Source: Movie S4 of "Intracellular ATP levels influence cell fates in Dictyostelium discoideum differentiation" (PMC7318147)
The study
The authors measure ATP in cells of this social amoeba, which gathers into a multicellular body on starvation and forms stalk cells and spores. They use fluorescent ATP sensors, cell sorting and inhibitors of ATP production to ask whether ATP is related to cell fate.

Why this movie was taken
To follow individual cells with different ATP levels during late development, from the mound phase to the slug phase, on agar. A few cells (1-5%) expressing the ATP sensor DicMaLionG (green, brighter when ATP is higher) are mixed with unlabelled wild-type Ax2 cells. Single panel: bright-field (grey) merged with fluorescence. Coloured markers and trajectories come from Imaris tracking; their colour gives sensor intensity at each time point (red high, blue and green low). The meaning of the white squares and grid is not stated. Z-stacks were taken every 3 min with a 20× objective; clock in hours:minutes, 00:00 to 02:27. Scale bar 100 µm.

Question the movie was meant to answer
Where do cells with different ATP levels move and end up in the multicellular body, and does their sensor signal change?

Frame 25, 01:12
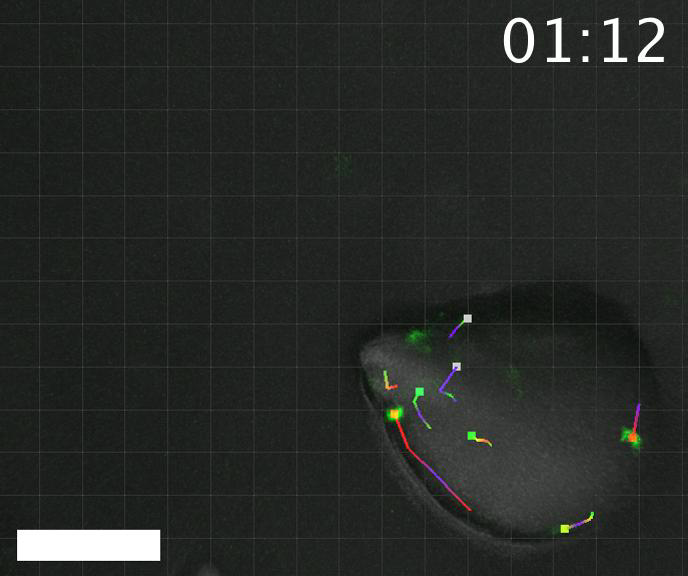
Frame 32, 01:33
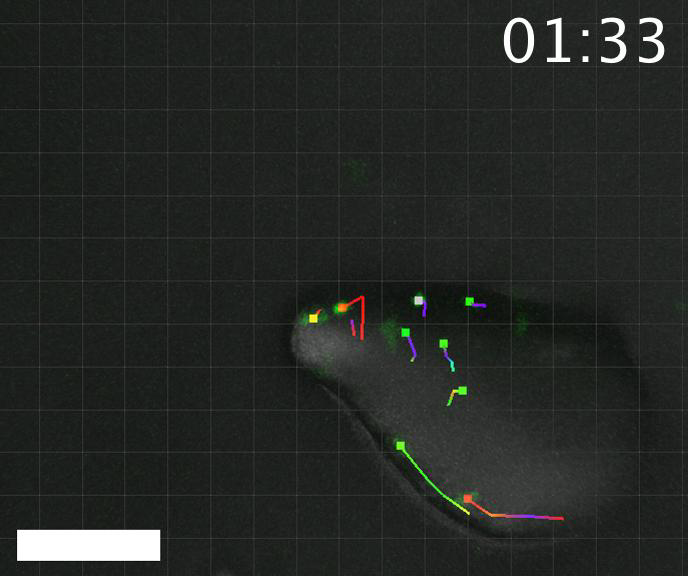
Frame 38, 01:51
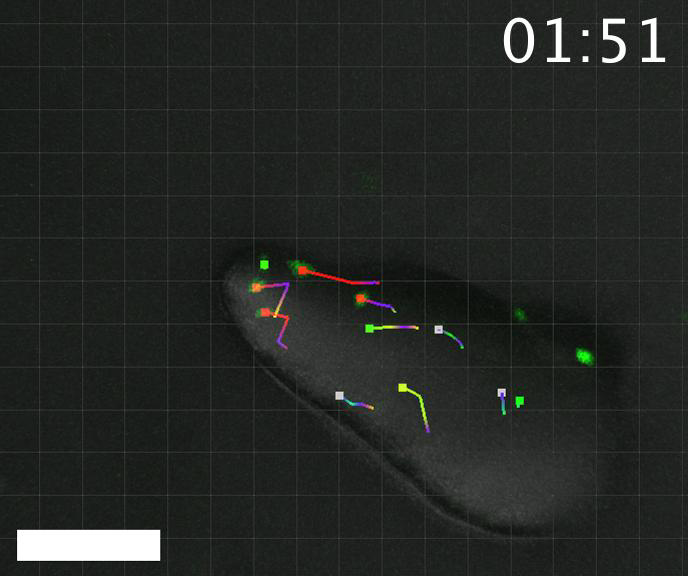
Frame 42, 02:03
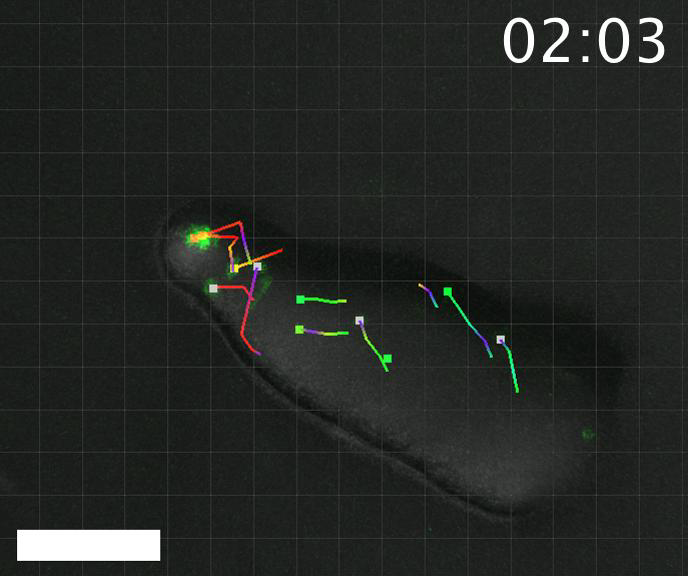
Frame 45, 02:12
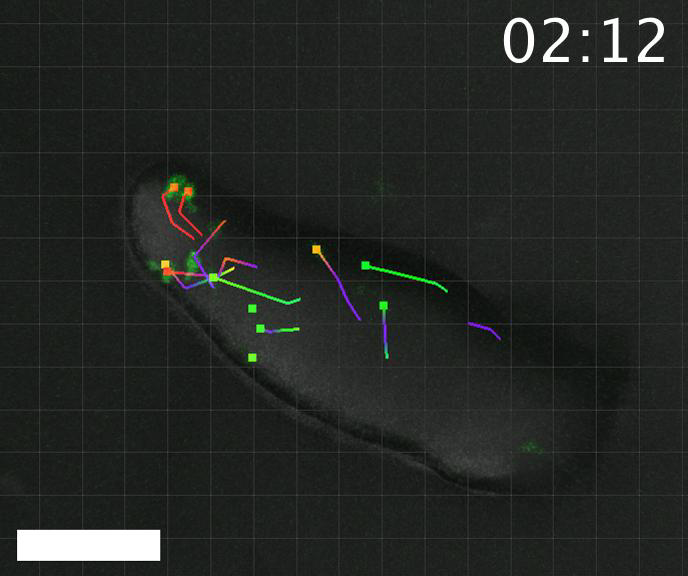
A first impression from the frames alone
The mound's single vortex seems to split: front cells reverse toward the tip while the rear keeps turning. Seen: a weak tracked cell on the upper flank moves away from the tip (the clockwise direction) until about 01:27, then reverses toward it by 01:33-01:39. Farther back on the same flank, an untracked bright cell keeps moving the old way (01:45-01:51), rounds the rear and returns forward along the lower side by 02:12. A second bright flank cell barely moves from 01:45 to 01:51, roughly between the two flows. Inference: mound rotation does not stop everywhere when the slug forms. Tip-directed streaming may take over from the front, with a stagnation point that moves rearward while a remnant vortex persists behind. The notes report residual rotation but not this split. It could mark how far tip-derived guidance has spread, although no cAMP is imaged.

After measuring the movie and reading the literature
One rear cell circles as the slug forms
As one slime-mould mound stretched into a slug, one bright cell ran backward along the side, round the tail and forward again while most mid-body cells drifted toward the tip; one cell cannot show whether the rotation split in two or simply tilted.

Two tests that the flow-splitting idea needs could not be run or did not decide it. Depth is not in the movie, and brightness by direction of motion gave overlapping values. Bright-field flow failed its positive control. What remains is a few sparse cells in one specimen.

A Dictyostelium mound rotates before it stretches into a slug. The reader saw front flank cells turn toward the tip while rear cells kept circling. I fitted the body outline, removed its 1.8 µm/min migration and measured three flank cells.

Seen: one of the three, a bright untracked cell, ran back along the upper flank at 4.9 µm/min relative to the body (frames 35-40), crossed the tail region and came forward at 3.7 (frames 43-46). Drift and elongation are too slow to produce this. A second, faint cell reversed in the image from -0.55 to +2.0 µm/min, but relative to the body only from -2.1 to +0.3: it stopped slipping and was carried. Its marker may have changed cells. The third stalled in the image and still slipped back at 1.6 relative to the body.

An automatic pass over the markers agrees with a change in the mid-body: 0 of 11 steps forward at frames 26-30 and 13 of 17 at frames 35-39. All 8 lower-flank steps were forward, but they end at frame 34, before the bright cell's loop. After frame 35, return flow at the rear therefore rests on one cell.

The bright cell seems to emerge from dim cells that crossed from mid-body to the upper flank in frames 26-34, a link made by eye. All three hand-tracked mid-body cells make the same crossing.

Untested: cause. One rotation whose axis bends as the body falls fits the inverted mounting and the weak brightness difference, about 0.45. Against it, an upward-moving cell was no dimmer than the bright one, and the bright cell dimmed at frames 41-43 without changing direction. A true split, about 0.3, fits the mid-body change, but its retreating stagnation point rests on two cells. No cAMP is imaged.

The paper draws rotation arrows only to 1:00 and says rotation ran until tip formation. Rotation continuing as mounds elongate and fall over as slugs is already published, as are front-rear differences in slugs. No other movie covers this stage. This is a thinly sampled case of known behaviour; the original z-stacks could decide it.

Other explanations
(a) True split, about 0.3: tip-directed movement takes over from the front while a posterior vortex remains. FOR: middle-band steps change from 0 of 11 forward (frames 26-30) to 13 of 17 (frames 35-39) while B1 still runs back; A stops slipping at s about +28 µm at frames 30-31, B2 stalls in the image at about -37 µm at frames 37-38. AGAINST: the retreating stagnation point rests on 2 cells, neither streaming forward relative to the body (+0.3 and -1.6); the rear vortex after frame 35 rests on 1 cell. cAMP is not imaged.
(b) B1 is a single atypical cell, or a wrongly joined one, and tells nothing about the bulk, about 0.15. FOR: 1 cell, unlabelled neighbours invisible. AGAINST: smooth path over 12 frames.
(c) Rotation purely about the long axis, about 0.1. AGAINST: B1's axial rates of -4.9 and +3.7.
Drift explains most of A's reversal but not B1. No identical consecutive frames. Bright-field displacement maps failed their positive control on the rotating mound and decide nothing.

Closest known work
Nearest, PMC3783435 (opened at passages): in parental Ax4 mounds rotation became more rapid at the finger transition and 'continued as such as the mounds elongated into fingers and fell over as slugs'. Same: rotation outlasts tip formation. Left as new: only one cell's tail loop and a front-rear difference in timing, in one specimen.
PMC6345914 (opened at passages): in migrating slugs the prestalk front moves rotationally and the prespore rear straight; cAMP oscillations fade as the tip forms. Differs: opposite arrangement, later stage.
PMC6478855 (opened at passages): tip-initiated backward cAMP waves in slugs; recalls scroll waves inferred from rotation in slugs. Differs: no split at the mound-slug change in passages read.
PMC9623536 (opened at passages): same group; ATP-rich cells move to the mound centre against rotation. Differs: mound stage only.
Siegert & Weijer 1992 (PMC49515) was unavailable; Dormann 1997 was seen only as a reference. Neither was read.

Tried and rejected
Bright-field block matching failed its positive control and was discarded. First threshold segmentation merged background with body, replaced by a fitted background. Blob width and sharpness did not separate depths: sigma about 5-6 before and 4.2-5.9 after, and sharpness was if anything lower when B1 was brightest. Halo by direction of motion: weak, overlapping difference. Marker colour was not used as ATP level. My first version gave the bent axis 0.6 and said the motions probably lie at different depths; a check does not support that strength, so both are lowered.

